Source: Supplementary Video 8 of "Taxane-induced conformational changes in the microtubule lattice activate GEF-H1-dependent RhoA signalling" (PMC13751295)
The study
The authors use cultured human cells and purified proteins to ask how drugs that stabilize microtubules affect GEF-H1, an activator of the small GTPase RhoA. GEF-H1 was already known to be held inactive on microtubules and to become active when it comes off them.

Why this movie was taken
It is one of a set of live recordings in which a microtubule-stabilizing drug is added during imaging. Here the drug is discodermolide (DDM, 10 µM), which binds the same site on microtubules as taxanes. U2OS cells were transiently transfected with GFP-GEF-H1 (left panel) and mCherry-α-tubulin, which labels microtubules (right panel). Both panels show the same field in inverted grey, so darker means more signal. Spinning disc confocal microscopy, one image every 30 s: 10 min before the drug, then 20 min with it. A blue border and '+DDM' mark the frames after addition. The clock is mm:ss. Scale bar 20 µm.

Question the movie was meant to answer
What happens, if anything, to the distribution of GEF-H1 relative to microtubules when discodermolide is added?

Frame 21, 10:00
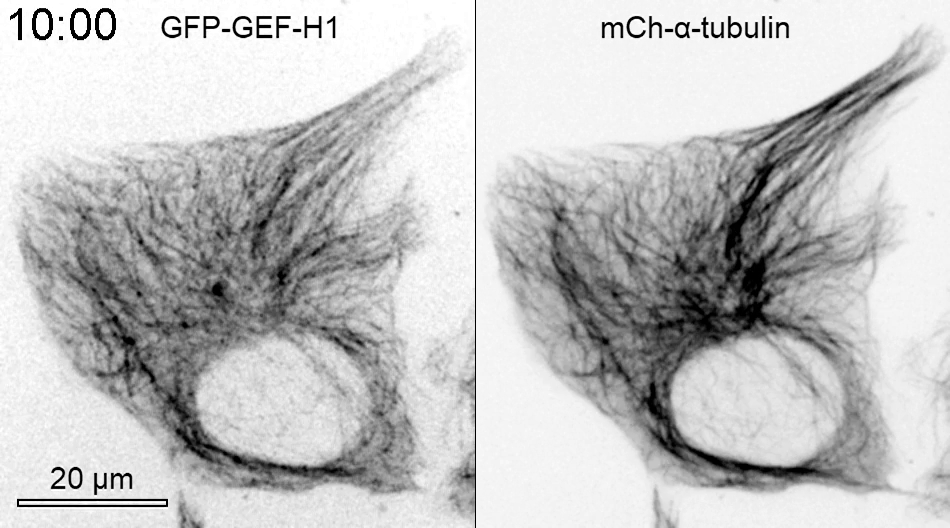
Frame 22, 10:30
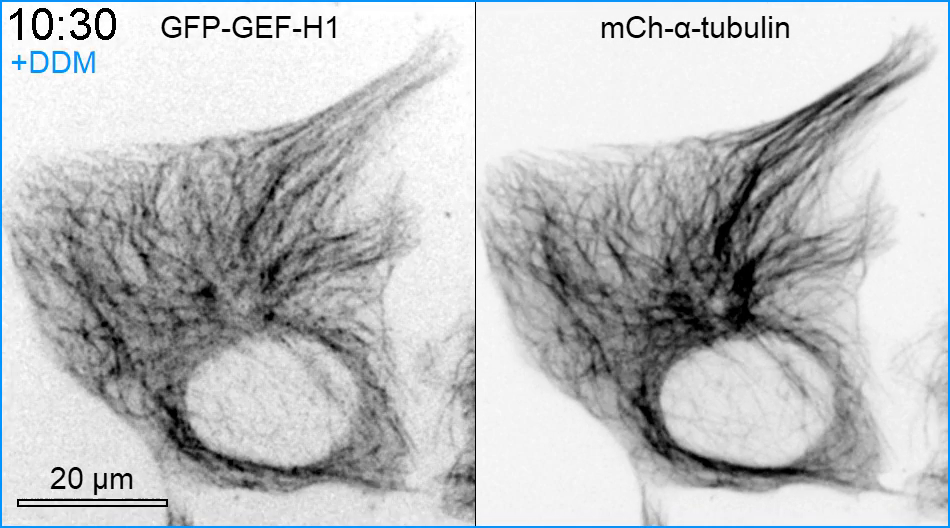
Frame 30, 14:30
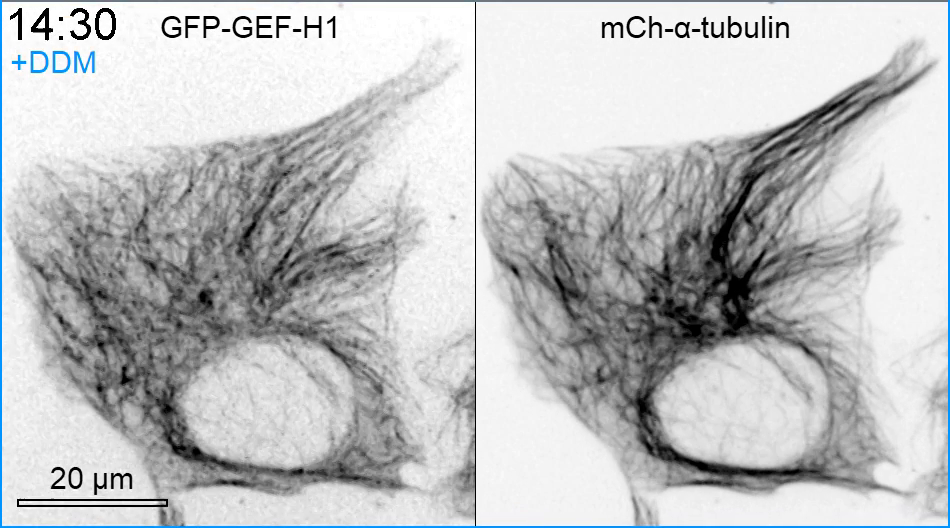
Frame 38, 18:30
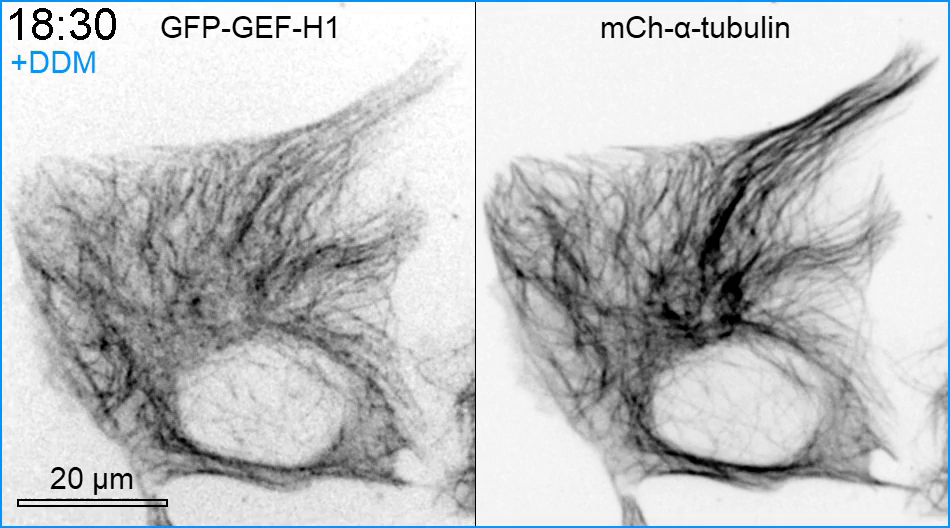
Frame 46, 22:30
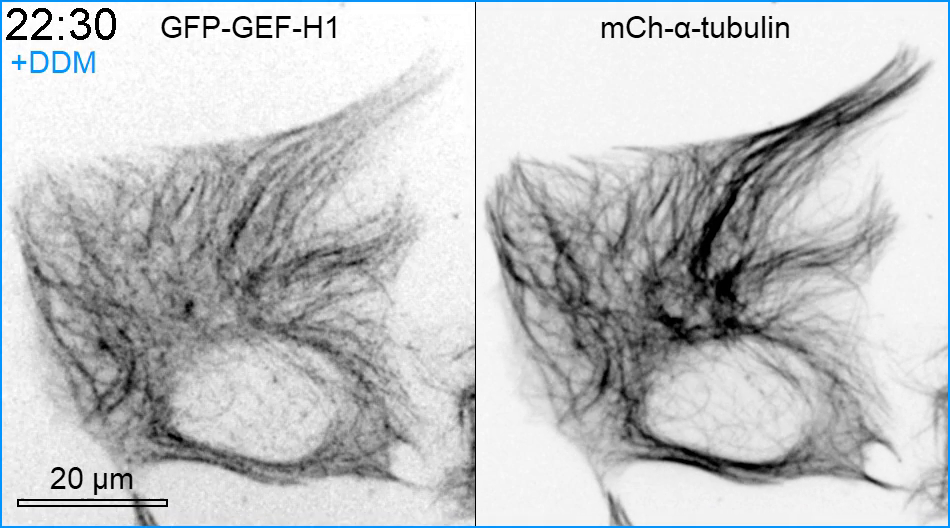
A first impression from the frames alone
Neighbouring microtubule streams in one cell carry very different GEF-H1-to-tubulin ratios. Seen: the long extension has some of the strongest tubulin signal but pale GEF-H1, increasingly so. The shorter lateral arm has moderate tubulin, yet by about 22:30–26:30 it is among the strongest GEF-H1 regions, although it too has become a bundled stream. Bundling alone therefore does not predict low GEF-H1. The two streams may differ in tubulin modification, age, lattice state or competing MAPs (inference). Total GEF-H1 is limited, so one arm could keep it while the other loses it. The difference predates the drug in the extension, so the drug may only sharpen it.

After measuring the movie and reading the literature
GEF-H1 is sparse on one protrusion's microtubules
In one cell, microtubules in a long extension carry about half as much GEF-H1 per tubulin as those in a neighbouring arm before any drug, and about a quarter as much by the end; this most plausibly reflects the known avoidance of stable microtubules, which the movie itself does not label.

What could not be tested comes first. Nothing in the movie marks stable microtubules, no raw data, FRAP or DMSO U2OS movie is available, and Fig. 3g could be read only as a legend. The cause is therefore inference.

What is seen, in one cell, is clear. The long extension has strong tubulin signal, yet its distal half carries about half as much GEF-H1 per tubulin as the neighbouring lateral arm before drug and about a quarter at the end (0.49, 0.44, 0.27, 0.23). An offset-independent slope gives 0.48 to 0.19, and pixels of equal tubulin give 0.55 to 0.22. Across 27 ROI and filter choices the slope ratio stays 0.43-0.53 at the start and 0.19-0.26 at the end.

The first reader's picture needs narrowing. The deficit is a gradient: mild near the cell centre and growing outward, with the arm still higher at equal distance. It exists at time zero and is already deepening before discodermolide. Relative to the arm, the slope trend does not change at drug addition, but the plain ratio does steepen there, so a drug contribution to the deepening is neither shown nor excluded. The whole-cell slope also drops from 0.74 to 0.51, consistent with bleaching.

In the other movies, a strongly poor protrusion appears in 2 of 3 without or before drug: the DMSO HT1080 tail (0.30-0.38 against 0.54-0.73 in the body) and the left arm of the Video 7 U2OS cell (0.32-0.33 against 0.56-0.60). Video 9's tail is not clearly poor, and Video 7's right tip only mildly so. Neither poor protrusion deepens over time. Protrusions are thus not poor as a rule; the arm in the main cell is itself a counterexample.

The likeliest explanation is known. The source paper finds GEF-H1 barely present on acetylated microtubules and absent from StableMARK-labelled ones, probably because stable lattices are expanded. A second study finds the same segregation in U2OS, and about a quarter of U2OS microtubules are expanded. I give this about 50%. Thin geometry with bleaching is the main rival, about 25%, followed by crowding or limited access, then competing proteins. Acetylation itself is unlikely to be the cause, since forcing it does not remove GEF-H1.

What remains as new is small: a live, protrusion-scale gradient that deepens in a lattice-compacting drug, in one cell. Raw ratio movies of several DMSO and discodermolide U2OS cells carrying StableMARK would settle it.

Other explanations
1) Thin geometry, focus or compaction of the extension plus channel-specific bleaching (about 25%). For: distal GFP falls while tubulin rises, the whole-cell median slope also falls 0.74 -> 0.51, and tips tend to be poorer. Against: slope and matched-tubulin measures keep the difference, both channels share optics, the arm stays near 1.05 in ratio.
2) Limited supply or access in a packed bundle (about 12%). For: gradient along the length, deepens as the stream compacts. Against: the arm bundles too and keeps GEF-H1; matched-tubulin pixels differ. Not tested by FRAP.
3) Competing MAPs or other tubulin marks (about 8%). Untestable here; forced acetylation or detyrosination does not remove GEF-H1 in the paper.
4) Discodermolide locally strips GEF-H1 (<5% as the cause of the difference, since it exists at time zero; a drug contribution to the deepening is not excluded, because the plain ratio steepens near addition). The paper reports no effect in fixed cells or in vitro.
5) Display or illumination artefact alone (<5%). A monotone display curve cannot give different GFP at matched tubulin; the ratio map is not a simple smooth field. Flat-field images are unavailable.

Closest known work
PMC13751295 (source, opened, nearest): same rule, GEF-H1 avoids acetylated/StableMARK microtubules in fixed U2OS. Left as new: only the protrusion-scale gradient and its deepening over time in one live cell.
PMC13559774 (opened in passages): in fixed U2OS, GFP-GEF-H1 colocalises with tyrosinated and segregates from acetylated microtubules; no neighbouring-stream comparison in the passages read.
PMC11471893 (opened in passages): 8 of 31 U2OS microtubules expanded, StableMARK subset mostly expanded; no GEF-H1 result in the passages read.
PMC9998657 (search result only): live StableMARK marker.
Seetharaman et al., Nat Mater: seen only in a reference list, not read.

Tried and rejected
Rejected as sole cause: display saturation, black-point offset, misregistration, ROI or filter choice, simple smooth vignetting, 'more tubulin always means lower ratio' (matched tubulin), distance from centre alone, direct effect of acetylation (paper's tests).
Went against my reading: plain ratio steepens near drug addition; Video 9 tail shows no clear deficit and Video 7 right tip only a mild one; Video 9 first frames have poor map reproducibility (r 0.61); whole-cell slope also declines; the arm tip falls late. Arm distance bins beyond 210 px contain almost no GFP signal and were ignored.

